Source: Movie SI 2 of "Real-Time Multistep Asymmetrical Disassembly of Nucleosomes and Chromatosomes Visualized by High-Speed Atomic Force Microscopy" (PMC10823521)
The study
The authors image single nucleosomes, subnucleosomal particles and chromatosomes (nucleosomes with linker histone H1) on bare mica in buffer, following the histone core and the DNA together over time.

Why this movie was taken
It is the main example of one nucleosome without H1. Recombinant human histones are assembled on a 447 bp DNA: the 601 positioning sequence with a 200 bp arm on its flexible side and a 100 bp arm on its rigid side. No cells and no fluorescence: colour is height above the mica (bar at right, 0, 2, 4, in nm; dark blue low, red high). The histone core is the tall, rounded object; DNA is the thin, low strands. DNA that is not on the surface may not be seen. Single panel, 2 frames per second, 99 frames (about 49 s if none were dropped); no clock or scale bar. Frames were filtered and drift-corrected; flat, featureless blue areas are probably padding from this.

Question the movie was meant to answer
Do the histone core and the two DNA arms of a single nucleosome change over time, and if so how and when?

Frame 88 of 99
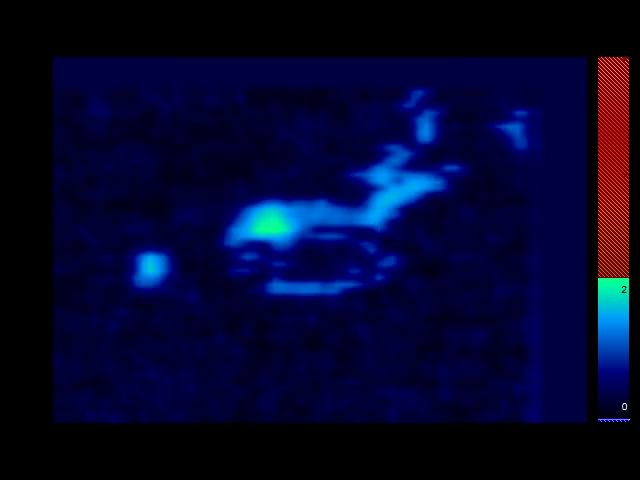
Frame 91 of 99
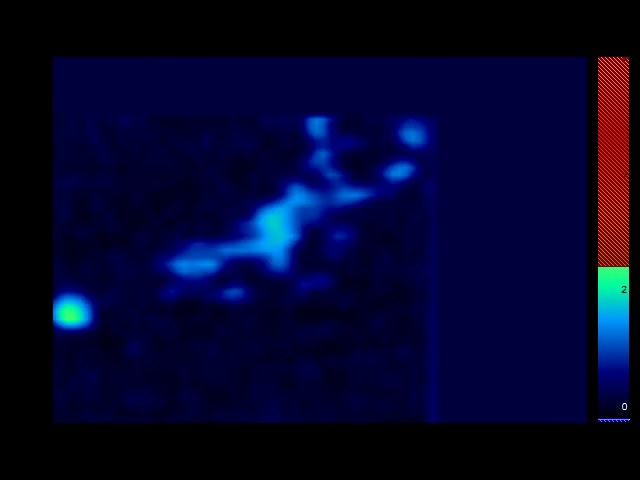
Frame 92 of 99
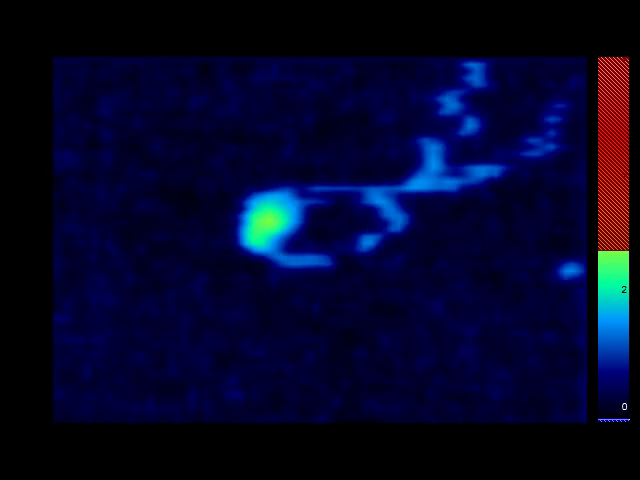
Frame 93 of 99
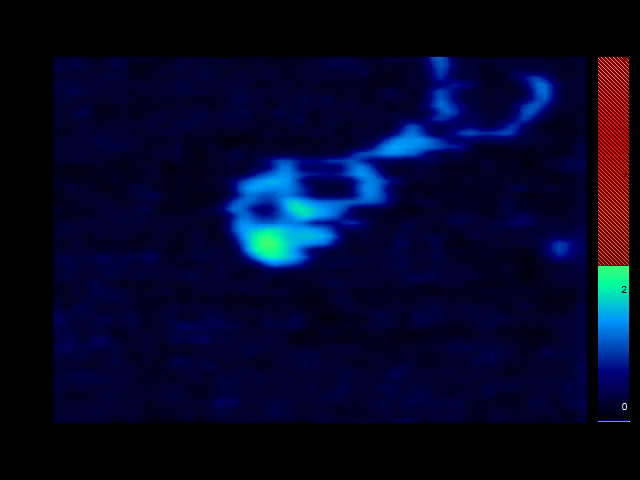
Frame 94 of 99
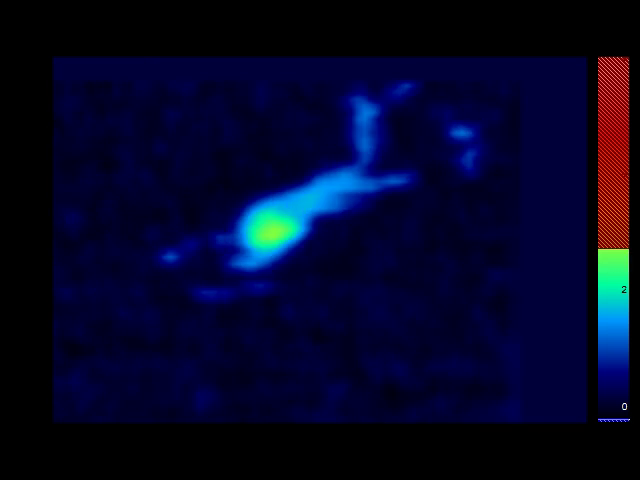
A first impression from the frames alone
The core changes place on the loop: far end, toward the arm contact, back, onto the stem, then the loop's flank. Seen: through frame 87 the core sits at the loop's far end. In frames 88-90 it lies nearer the fork, with loop DNA visible as spots to one side. In frames 92-93 it is far out again. In frames 94-97 the tall body lies on or against the paired stem, while a dotted ring curves behind it. In frame 99 a bead sits on the loop's flank, away from the stem. Inference: the histone remnant may slide along slack DNA, or bind the second duplex at the contact and be handed between segments of the same molecule. The notes treat these frames mainly as shape instability. Tip dragging or motion between scan lines could contribute.

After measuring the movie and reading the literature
Histone remnant shifts along its DNA loop
In the last six seconds, the histone remnant of one dying nucleosome leaves the end of its DNA loop, comes back, then moves to the crossing of the two DNA arms and finally onto the loop's side, and part of it may sit on the bare surface for two seconds in between.

What could not be tested comes first. The DNA length on both sides of the bead cannot be followed because much of the loop is lifted, and there is no retrace and no lower-force run of this molecule. The mechanism (sliding, hand-over, folding or tip) is therefore open.

What is seen is one nucleosome that has lost most of its histones and keeps a remnant at the end of a DNA loop closed by its crossing arms. The first reader said that the remnant changes place in the last frames. It does. The authors' drift correction follows the tall body; undoing it leaves the arm fork nearly still, by eye in frames 84-96 and within about 12 px in four frames by template matching, with three others 28-50 px off. Against frames 70-87 (36.9 +/- 1.8 nm from the fork), the tallest body is outside the earlier range in 10 of 12 frames: closer in 88-91, back in 92-93, 20 nm away in 94, 6-8 nm in 95-98, 30 nm in 99. Frame 89 is marginal, 91 and 95 have no clear bead, and the fork was hand-placed in 97-99.

The return in frame 92 has a partner. In 88-91 a free blob sits on the mica near the old core site, and it is gone when the core regains height. With DNA-inclusive discs, core plus blob is 341-344 nm3 against 347 +/- 14 in 3 of 3 frames. Two measurements speak against a clean balance: volume above 1.3 nm falls from 74-89 to about 30-35 for core and blob together, and the authors' trace rises only slightly. Splitting and rejoining is thus about as likely as not; an unrelated visitor is possible.

The paper calls frame 88 an ejection that leaves the field of view and plots bare DNA from about 47 s. Frame 99 still shows a 2.53 nm bead, but its disc volume, 208 nm3, is no larger than that of a stem without a bead, so the amount of protein left is unknown.

Movement of a remnant round a loop is already in this paper for a de novo tetrasome (by eye in Movie SI 5; 1 of 5 movies opened), as is a shed dimer rejoining a hexasome, and the text says that in this movie the dimer diffuses over the DNA. Crosslinked nucleosomes show none in six sampled frames, but they have no loop.

Verdict: the relocation is real in one molecule. Sliding is plausible and known in kind, hand-over is untested, and the new part is small: larger movement than the tracked movie shows, and an end state that may not be bare DNA.

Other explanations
(a) The loop folds or swings and the core keeps its place on the DNA: about 0.25 for 88-90, 0.4 for 94-98; cannot be excluded.
(b) Tip dragging or motion between scan lines: frame 93 looks doubled and streaked and many steps run along the fast axis; moves in both directions and still arms speak against it as sole cause (about 0.2). Likely a contributor.
(c) Drift correction as cause: rejected, undoing it makes the movement clearer.
(d) The blob is an unrelated particle: visitors occur at the lower right in frames 34-41, peak to 2.47 nm. Timing speaks against; about 0.3, since the volume balance depends on the measure.
(e) Hand-over between DNA segments at the crossing: body at the stem in 94-98, on the flank in 99; no test separates it from sliding or folding; about 0.1.
(f) The tall stem of 94-98 is stacked DNA, not histone: fits 95 (1.92 nm) and 91; peaks of 2.24-2.72 nm in 94 and 96-98 exceed the normal stem; about 0.25. The authors' near-zero volume from about 47 s agrees with (f).

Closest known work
PMC10823521 (the source, the only paper opened): same kinds of event, loop movement of the tetramer in Fig. 2C/3E-F and rebinding of a shed dimer in Fig. 2A, and diffusion over DNA stated for this movie. Left as new: for this one molecule, movement relative to a still fork larger than the tracked movie shows, the blob's disappearance together with core regain, and a bead in the stage called bare DNA. Katan et al. (its ref. 29), cited for tetrasome diffusion, was not opened and may be closer. PMC8345847 and PMC8062685 (search openings only): simulations, no imaging. Three searches of openly licensed papers found nothing nearer.

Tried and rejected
Two-sided bead-to-contact contour: not reliable, lower strand lifted or broken. The one-sided shortest path agrees with the straight distance except in 87 (52 against 40 nm). The free-object finder returned the loop itself in many frames; only small separate objects are cited. Template matching failed in 79, 87, 92 and from 97. The first distance script failed. Volume above 1.3 nm was tried as a DNA-free measure and did not balance. Drift correction as cause: rejected. Movement in other movies was judged by eye only.

